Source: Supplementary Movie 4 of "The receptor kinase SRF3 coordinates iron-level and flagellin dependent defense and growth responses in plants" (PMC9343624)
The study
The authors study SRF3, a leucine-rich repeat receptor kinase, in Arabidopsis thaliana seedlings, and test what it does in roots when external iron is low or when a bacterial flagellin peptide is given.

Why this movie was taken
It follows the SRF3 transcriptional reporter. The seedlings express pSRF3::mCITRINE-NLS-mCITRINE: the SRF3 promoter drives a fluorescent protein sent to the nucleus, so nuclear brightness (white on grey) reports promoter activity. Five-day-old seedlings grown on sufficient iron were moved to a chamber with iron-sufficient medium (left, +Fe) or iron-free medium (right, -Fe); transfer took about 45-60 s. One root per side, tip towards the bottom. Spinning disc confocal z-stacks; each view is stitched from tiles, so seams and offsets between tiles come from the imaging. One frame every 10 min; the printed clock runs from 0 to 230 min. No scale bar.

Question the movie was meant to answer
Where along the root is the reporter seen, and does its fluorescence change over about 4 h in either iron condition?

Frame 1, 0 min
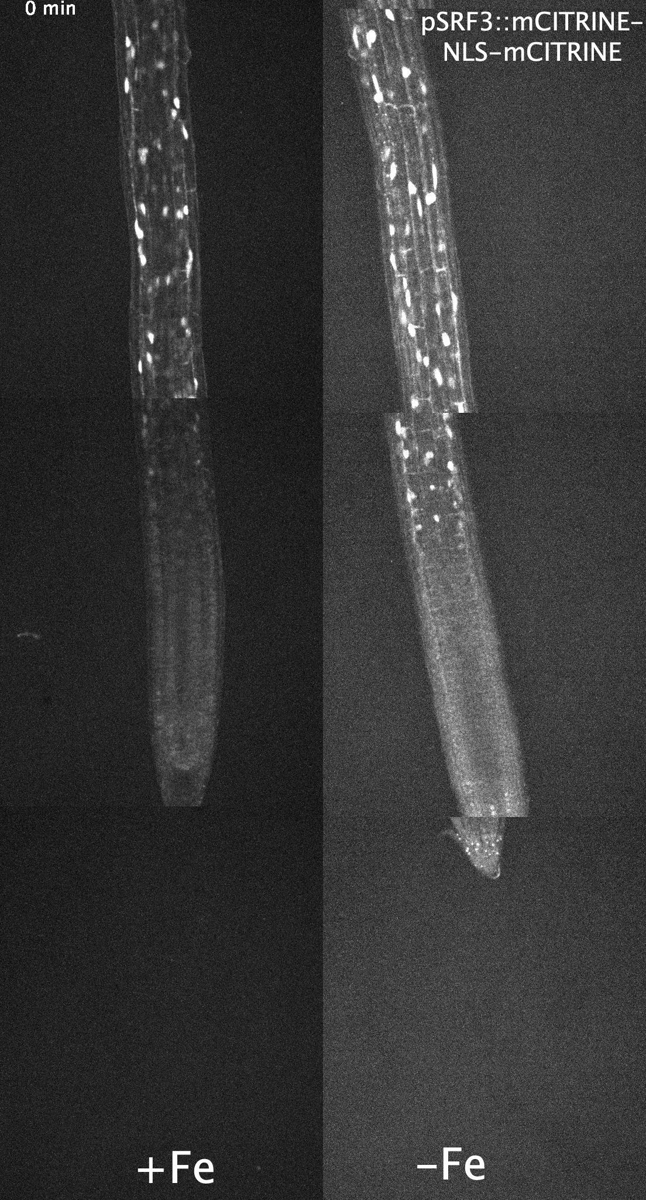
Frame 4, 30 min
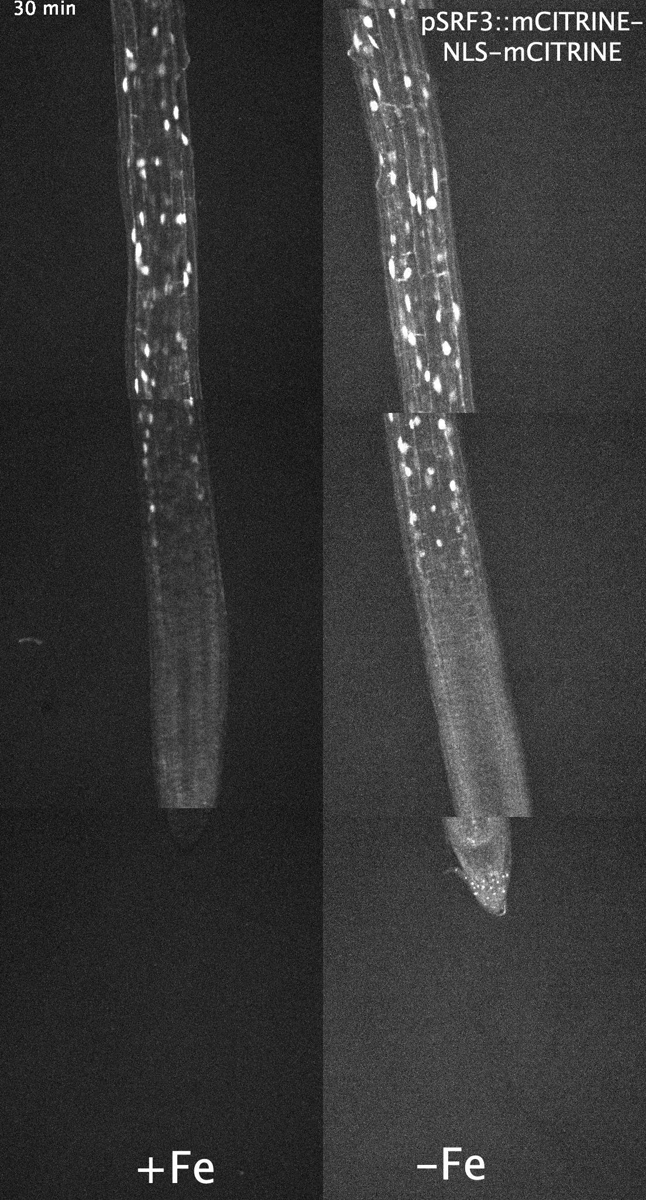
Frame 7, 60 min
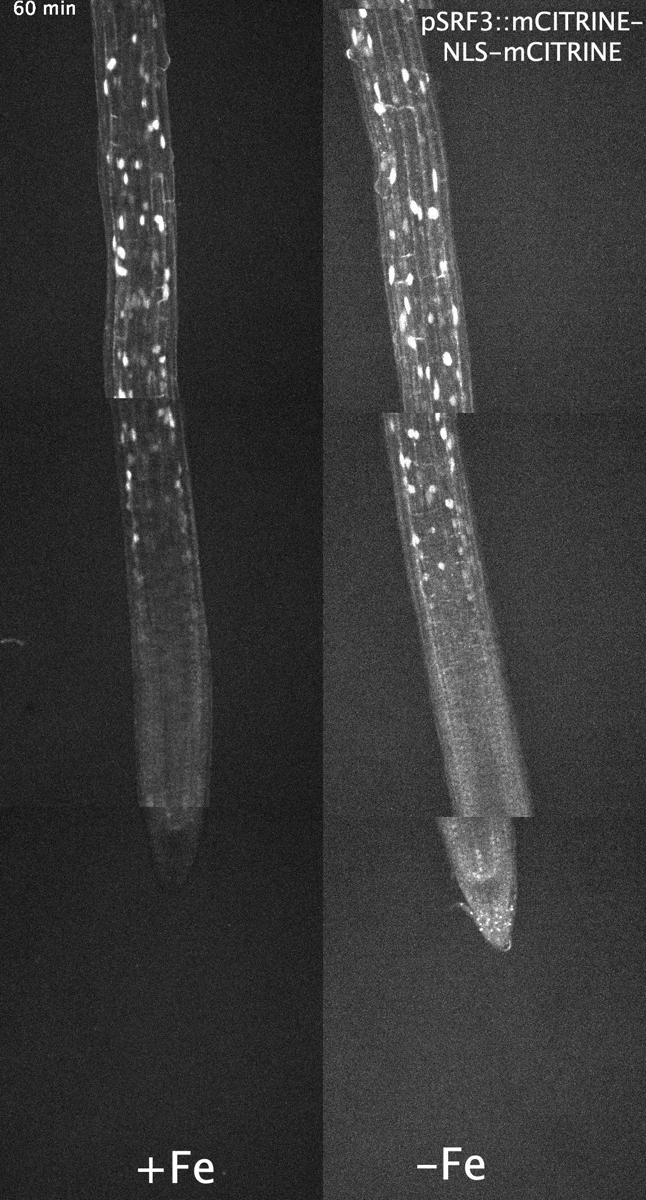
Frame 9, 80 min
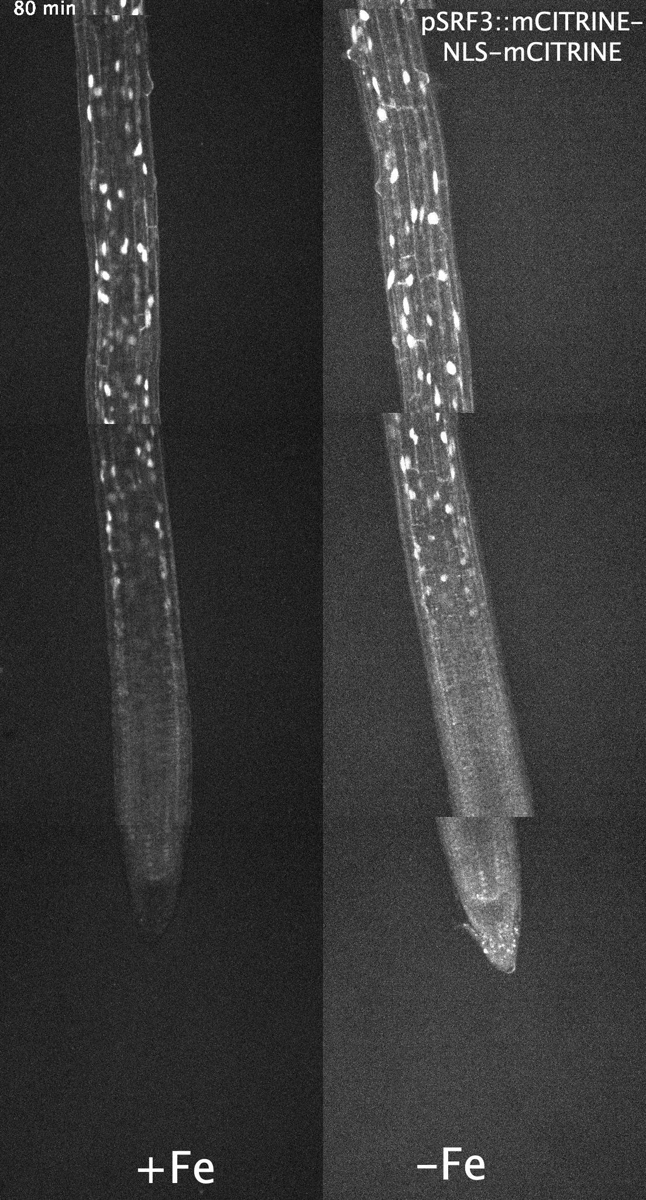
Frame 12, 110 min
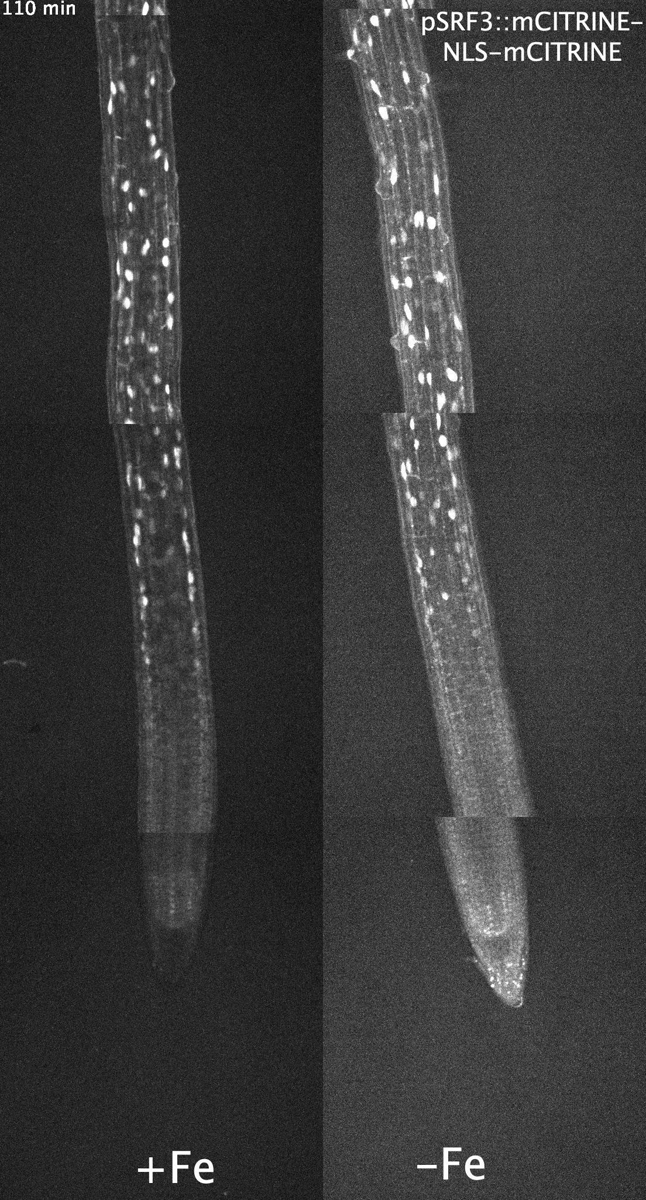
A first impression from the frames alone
Recruitment of new positive cells is two-phase without iron: the front slips, then additions resume. In the frames, the −Fe root starts with bright nuclei close to the meristem. These fall behind the tip with few replacements until about 180 min, after which faint nuclei below them brighten and the gap stops widening. Established nuclei stay largely bright. A pause followed by resumption could mean transient weakening of promoter activation in newly expanding cells and then adaptation. It could equally be cohort spacing, a root returning from an unusually tipward starting pattern, or reporter maturation lag. Long-lived mCITRINE makes recruitment of newly positive cells a more informative readout than total brightness. Biological interpretation is inference from one root.

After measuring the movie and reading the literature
SRF3 reporter front slips in one iron-starved root
In one root moved to iron-free medium, the youngest strongly glowing nuclei fell steadily behind the growing tip for almost four hours, but the claimed pause and restart of newly glowing cells rests on two or three faint nuclei and depends on how brightness is measured.

What is missing comes first: this is one -Fe and one +Fe root, with different starting patterns. Replicates, matched starts and a short-lived reporter are not available, so no cause can be assigned.

SRF3 promoter activity begins as root cells leave the meristem and elongate. Growth carries every cell away from the tip, so a stationary front of bright nuclei needs continual recruitment. The first reader proposed that in the iron-free root recruitment paused until about 180 min, then resumed.

The first half holds. The tip advanced steadily at 11.3 px per 10 min, while the nearest strong nucleus fell from 355 to 463 px behind it. It is one cell, followed in 24 of 24 frames without losing contrast. Of 11 tracked objects that passed the original front position behind it, 0 became strongly bright and 3 moderately so; 4 of the 11 never exceed noise level. Recruitment was not abolished: among 11 nuclei that began just beyond the front, strong ones rose from 4 to 7. The growth field shifted back by roughly 30 px, late, explaining about a quarter of the slip.

The second half is weak. For strong nuclei the gap kept widening from 180 to 230 min. At an intermediate threshold it plateaus, and some counts step up at 190 min; other filters give a gradual rise, an earlier step or no clear change. Of the two main late nuclei, one rose gradually throughout; the other was bright at 0 min, dipped and returned. That dip is not plainly blur, so focus is unproven, although the z-step was 50 um.

The +Fe front gained roughly 130 px on the tip by 150 min, then appeared to fall back by about 100 px where it met a dim tile and seam, so later frames cannot be scored. It also started farther back, so the pair may be two roots on opposite sides of an ordinary position.

The paper offers population data. Mean reporter signal is flat in 18 -Fe roots. Supplementary Fig. 5a measures this front after 2 h of ferrozine and finds it closer to the tip on average, with broad scatter; flg22 does likewise in Supplementary Fig. 9j. The authors read the reduced distance as slight activation. Neither figure follows the front in time, and searches found no equivalent.

My view: a real slip in one root, most likely ordinary variation in where cells turn on, with a restart not securely resolved. A transient iron effect remains possible at about 7%. Front distance against starting distance in replicate movies of this line would settle it.

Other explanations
1) Iron loss transiently weakens switching-on in cells leaving the meristem, then adaptation (about 0.10). For: 0 of 11 followers reached contrast 80; +Fe front moved tipward to 150 min. Against: 1 root per arm with different starts; mean reporter signal of 18 -Fe roots is flat over 4 h (this average would be insensitive to the front); with ferrozine at 2 h the front is on average CLOSER to the QC (p=0.005, n=41 and 39), opposite sign though different treatment; slip is under way by 20 min (355 to 374 px), early for a promoter effect read through a stable protein (inference); no resumption in strong nuclei.
2) Growth zone moves from the tip and carries the front (about 0.10, partial cause). Recession from tip at 350-400 px: 3.8, 3.7, 2.9 px per 10 min (0-80, 80-160, 150-230 min); at 400-450 px 5.2, 5.1, 4.3. I infer a late shift of about 30 px, about a quarter of the slip.
3) Focus, tile or display artefact (about 0.15 for the late restart; near 0 for the slip). For: z-step stated as 50 um; nuclei look blurred at 120-160 and crisp at 200-230 min. Against: sharpness above the lead cell is flat at 180-230 min (7.5-8.0), background only 57 to 55, nucleus A's width index does not change clearly.
4) Maturation lag or dilution of long-lived mCITRINE (about 0.05): delays and smooths onset; cannot be separated here.

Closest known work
Nearest opened: PMC9343624 (source). Same reporter and same front distance, but snapshots (2 h ferrozine, 4 h flg22) in which the front moves towards the tip; no tracking in time. Left as new: a front tracked cell by cell slipping 108 px in 1 root without chelator; no established cause. PMC13666039 (opened at matching passages only): SRF3 follow-up; restates little promoter activity in meristem, moderate in transition/elongation, maximal in differentiated zone; those passages give no iron time course of this reporter. PMC11085590 and PMC10671601 (abstracts only): root tissue treated as moving flow, the principle of the co-moving analysis; no SRF3. PMC5100013 (abstract only): kinematics with RNA-seq in poplar root osmotic stress; related idea, different stress and species.

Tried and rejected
Automatic +Fe tip finding in a check failed in several frames (for example 8 and 9, at 1048 and 1064) and was replaced by a check. A text-masked tip finder locked onto the printed label; discarded. Automated threshold-crossing events included broken tracks and wall fragments; replaced by co-moving counts and per-track counts. Thresholds below about 35 mostly give noise and walls. Tip slowing rejected: speed constant. Growth-zone shift rejected as sole cause. Display rescaling at 180 min rejected. My first reading that nucleus A was merely refocusing is withdrawn as unproven: integrated signal changed without a clear width change. Movies 3 and 5 inspected but do not report the SRF3 promoter.

